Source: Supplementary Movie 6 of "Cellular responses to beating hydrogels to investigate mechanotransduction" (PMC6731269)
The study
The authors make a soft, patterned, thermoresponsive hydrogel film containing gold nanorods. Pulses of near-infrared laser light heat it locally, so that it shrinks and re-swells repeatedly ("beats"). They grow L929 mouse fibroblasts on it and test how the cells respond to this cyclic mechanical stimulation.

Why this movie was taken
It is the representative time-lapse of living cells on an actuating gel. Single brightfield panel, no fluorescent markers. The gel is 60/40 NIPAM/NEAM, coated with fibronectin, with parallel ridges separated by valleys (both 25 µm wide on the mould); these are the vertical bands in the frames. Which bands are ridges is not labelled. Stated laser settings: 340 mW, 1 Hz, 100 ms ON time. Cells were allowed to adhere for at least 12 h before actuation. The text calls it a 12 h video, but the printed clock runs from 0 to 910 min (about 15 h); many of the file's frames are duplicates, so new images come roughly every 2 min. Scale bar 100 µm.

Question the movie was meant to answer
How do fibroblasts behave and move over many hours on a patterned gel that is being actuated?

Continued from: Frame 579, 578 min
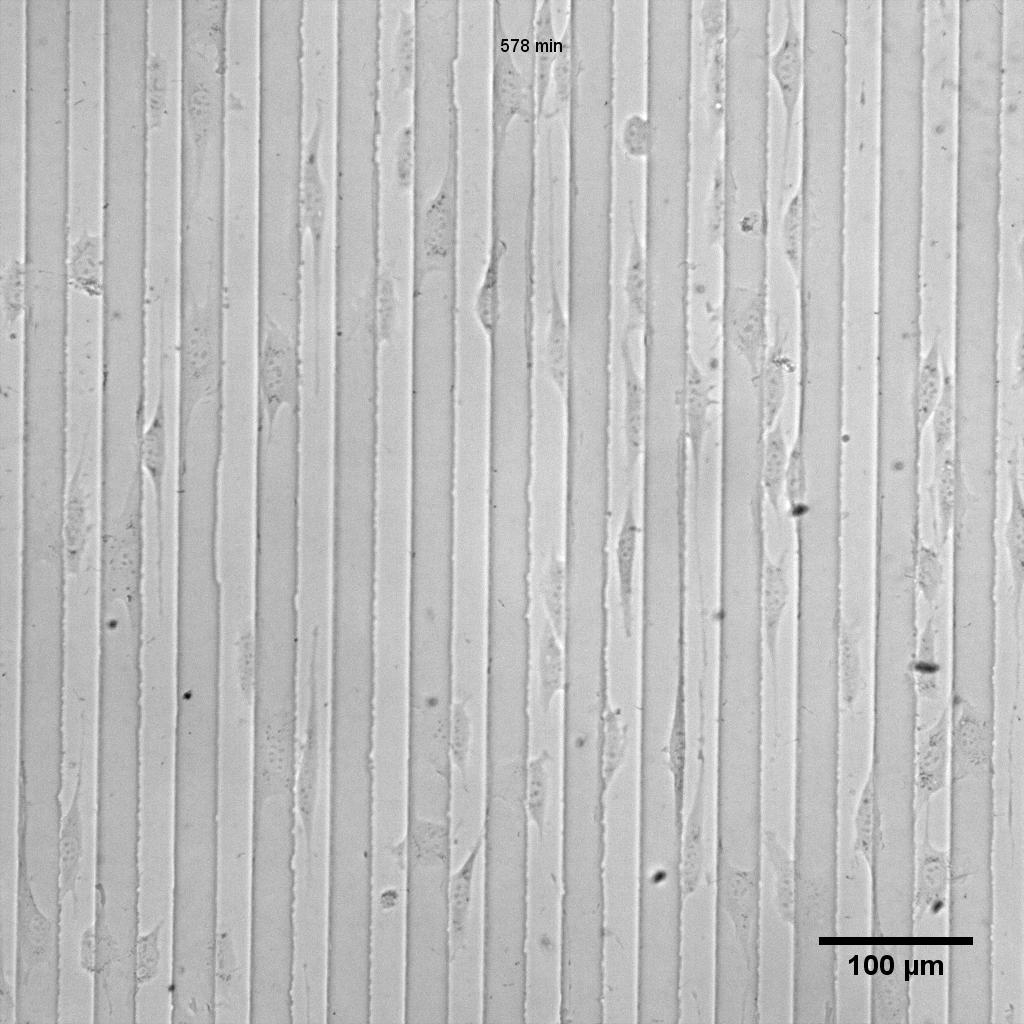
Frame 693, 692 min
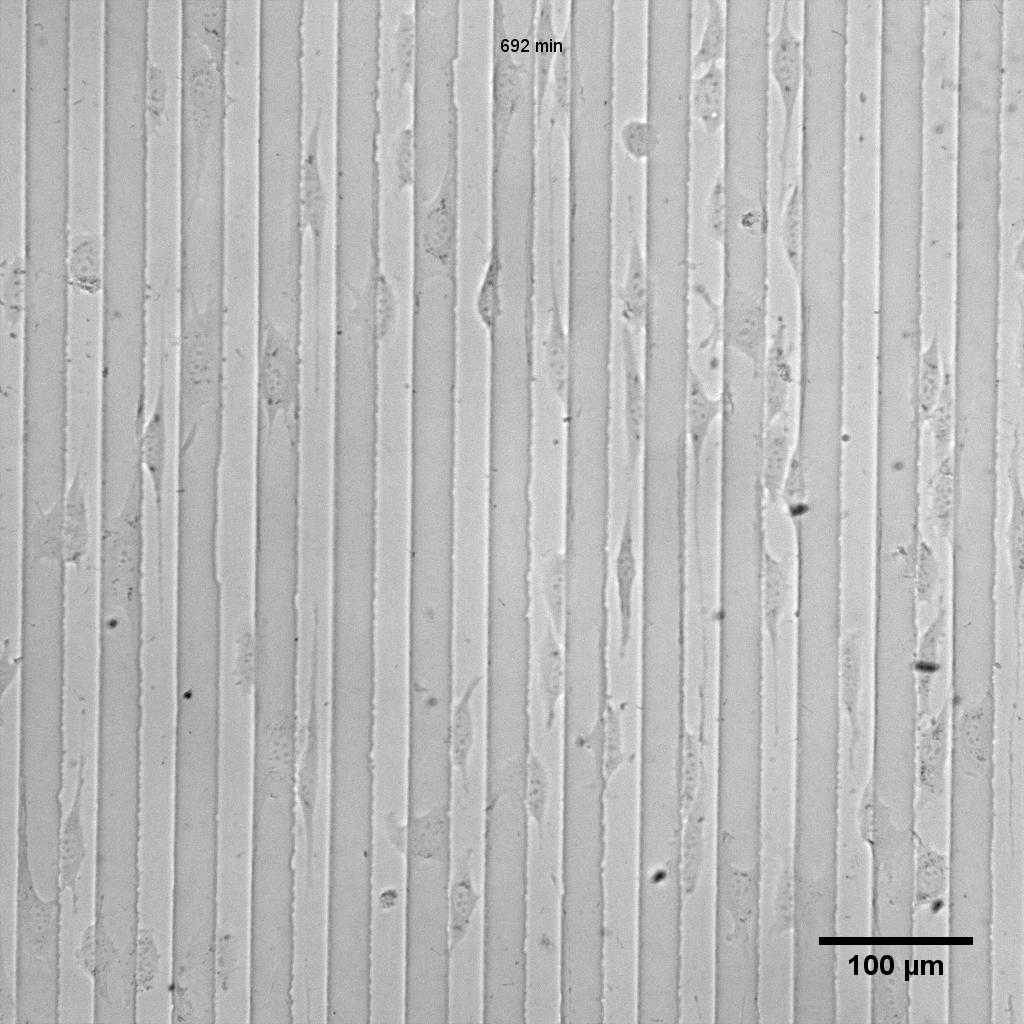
The fibroblasts are again remodelling their edges more than they travel, and no new mitotic doublet is evident. Only the top-edge cell has divided in view since 350 min, against repeated divisions before then, so chance is now a weaker explanation for the lull. Partial synchrony after plating, or stress from heating or beating, could explain it; no control separates these.

The slim dark spindle pressed against a border in the lower right shifts inward from about 636 min and flattens on the adjacent band, so borders can be crossed sideways without a broad arm. Further right, another cell does the opposite, spreading a broad lamella over the next band while its nucleus stays behind. Nearer the centre, a cell plants an arm on its band's opposite border by about 672 min. The concave edge between its anchor points suggests actomyosin tension.

In the right-hand column, the probing cell extends and retracts side processes for two more hours without moving across. The granular cell near the top becomes rounder and now sits partly over the border, but does not divide, further weakening mitosis. Its outline has not shrunk, so there is no sign that it is detaching.

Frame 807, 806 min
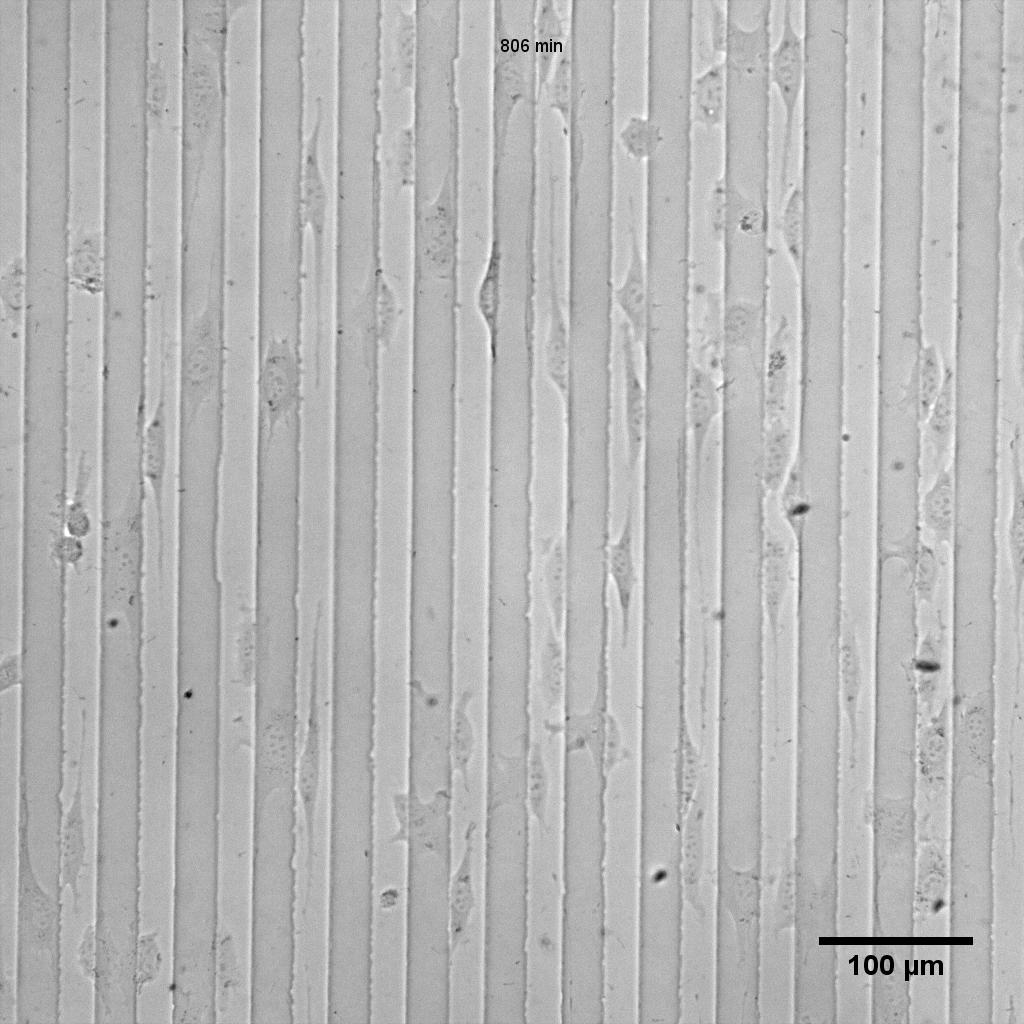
The fibroblasts can still enter mitosis and divide after about 13 h of filming, so the division lull was not a complete arrest. At the left, a spread cell with an arm across the neighbouring band withdraws it and is compact by 712 min, with a chromosome plate already visible across the groove. It stays round until about 768, cleaves by 772 and is two touching round daughters by 776. They lie mainly along the groove, slightly oblique. This mother was broad and straddled a border, but kept an upward process that shortened and beaded without being lost. That is consistent with an anchored retraction fibre biasing the axis even when the cell is not slim. One division cannot show whether the rate has recovered.

Border crossing continues. A lower-right cell's nucleus now lies in the adjacent band, which its lamella had already reached at 692. A cell near the top probably makes a similar move. The central slim spindle plants a side arm on its border by 788, and the right-column prober extends an arm most of the way across the next band.

The granular round cell is now angular with short points, so it retains some anchorage.

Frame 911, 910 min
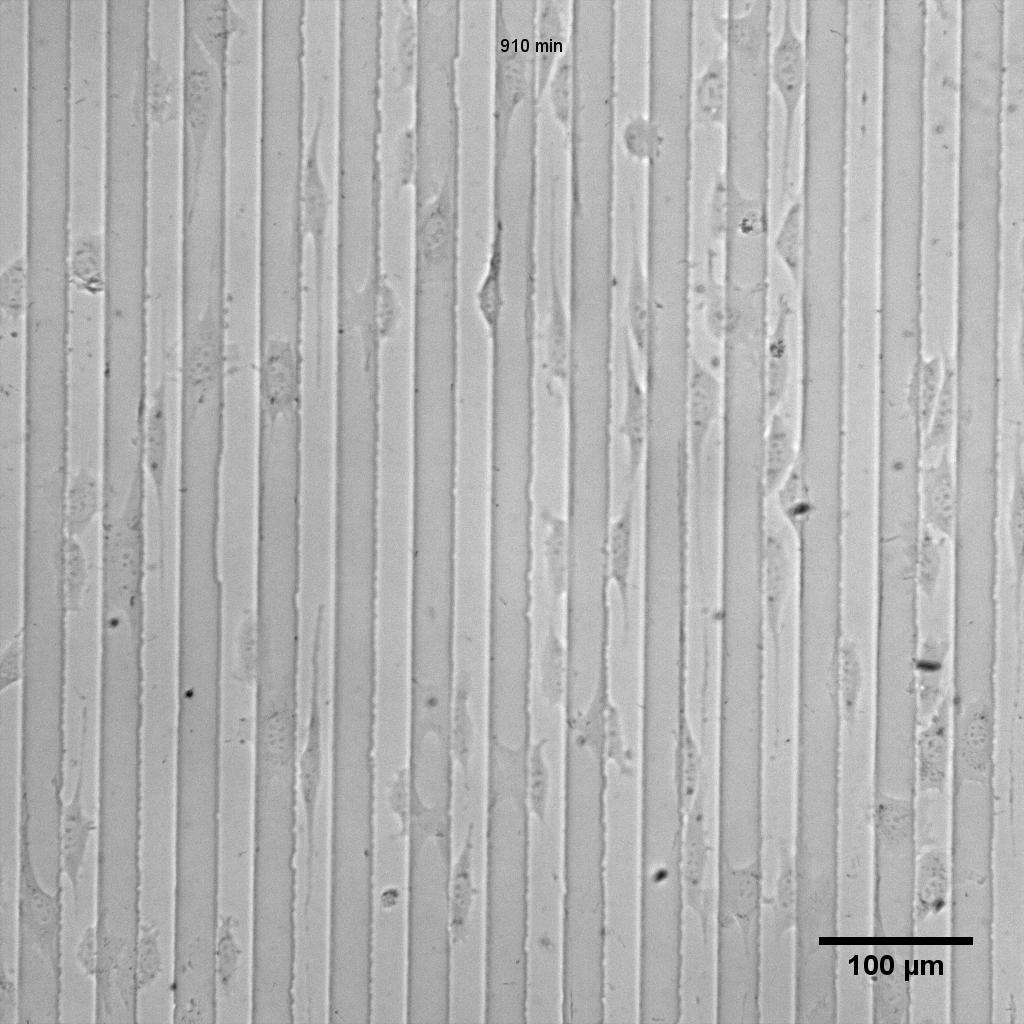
The fibroblasts end the film still attached, migrating and recovering from division. The left-hand daughters have lost their round shape by about 824 min, then separate along the groove from about 20 to 40 µm. They stay in their mother's band, as expected if groove-aligned adhesions form while cortical tension falls.

Border crossing also continues. The star-shaped lower-centre cell's nucleus now lies in the band to its left, while a tail remains in the old one, so its rear adhesions probably release last. The cell right of centre that changed bands around 400 min is now going back: its nucleus straddles the border of the band it left by about 850 and is still there at the end, with a broad lamella behind. Crossing therefore does not commit a cell to its new track. Other attempts fail: the right-column prober withdraws its long arm, again without moving across. The dark spindle extends its upper process and shortens its lower one.

The granular cell stays compact, its short points coming and going, and does not divide, so its anchorage fluctuates. No new doublet appears. Fibroblasts can thus move and divide for 15 h on the actuated gel, but this movie cannot separate beating from topography or heat.

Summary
L929 fibroblasts normally crawl by gripping fibronectin through integrins, extending actin protrusions and contracting with myosin. Here ridges bias that cycle along the bands. At 0 min, spindles already lie along the grooves and three pairs of daughters are finishing division; two more round cells cleave by 18 min. By 122 min most daughters have respread as aligned cells. Further cells round up, divide and flatten through 350 min, mostly along the grooves. One lower-left mother divides across them, at about 256 min, and her daughters disperse sideways. From 350 to about 700 min the cells mainly reposition, with only one division in view, at the top edge around 525–530. Cells extend and withdraw side arms within minutes. Most fail to cross, but in some an arm holds in the next band and the nucleus follows (388–464 min, and again by 806 and 910). One cell crosses a band, crosses back, and at the end is returning again. A left-hand cell divides by 776 min and its daughters respread by about 824. At 910 min the population is still attached and mostly aligned.

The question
The movie answers this partly. It shows well how the fibroblasts behave: they stay attached, remodel their edges, drift slowly along the bands, sometimes cross borders, and divide. Compare the doublets at 0 min with the respread daughters at 122, the late division at 350, and the aligned, attached population at 910. Most cell bodies travel little, so migration is slow and intermittent.

It does not show what beating contributes. Alignment precedes filming, individual beats cannot be resolved at one image every 2 minutes, and there is no static or heated-only control here. The bands' width changes only slowly, by about 2 µm, partly with focus, so the gel's beating is not visible in these frames. The same study's thermal movies show that each laser pulse also warms the spot by about 2 °C. Contact guidance alone could explain the alignment. The movie supports tolerance of actuation, not a specific mechanical response.

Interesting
1. A retained process may set division axis better than mother shape. Of about fourteen divisions, only one is clearly across the grooves, in a broad mother with no visible process. Another broad mother, which kept a process, divided mainly along them. Anchored retraction fibres could orient the spindle, as in other cells (PMC7614879). But the round cell at lower left showed no obvious fibre and still divided along the groove, so fibres cannot be the whole story. Low to moderate confidence. Test: label actin and tubulin, cut the fibres by laser, and measure the axis.

2. Divisions thinned after 350 min: nine cells cleave in view in the first 350 min, two in the next 560. Chance alone fits this poorly, although the cut-off was chosen after seeing the data. Partial synchrony after plating, heat stress or mechanical stress could explain it. Moderately sure of the lull, unsure of the cause. Test: cell-cycle (FUCCI) reporters on beating, static and temperature-matched gels.

3. Cells appear more often on the lighter bands than the darker ones, by roughly two- to threefold at 910 min by eye, although the lighter bands are slightly narrower (about 23 against 27 µm). Many on the darker bands look broader and flatter. Height, local stiffness, fibronectin density or seeding could cause this. Moderately sure of the bias, unsure of the cause; spread cells are harder to see. Test: identify ridges by profilometry, map stiffness and fibronectin, and track occupancy from plating.

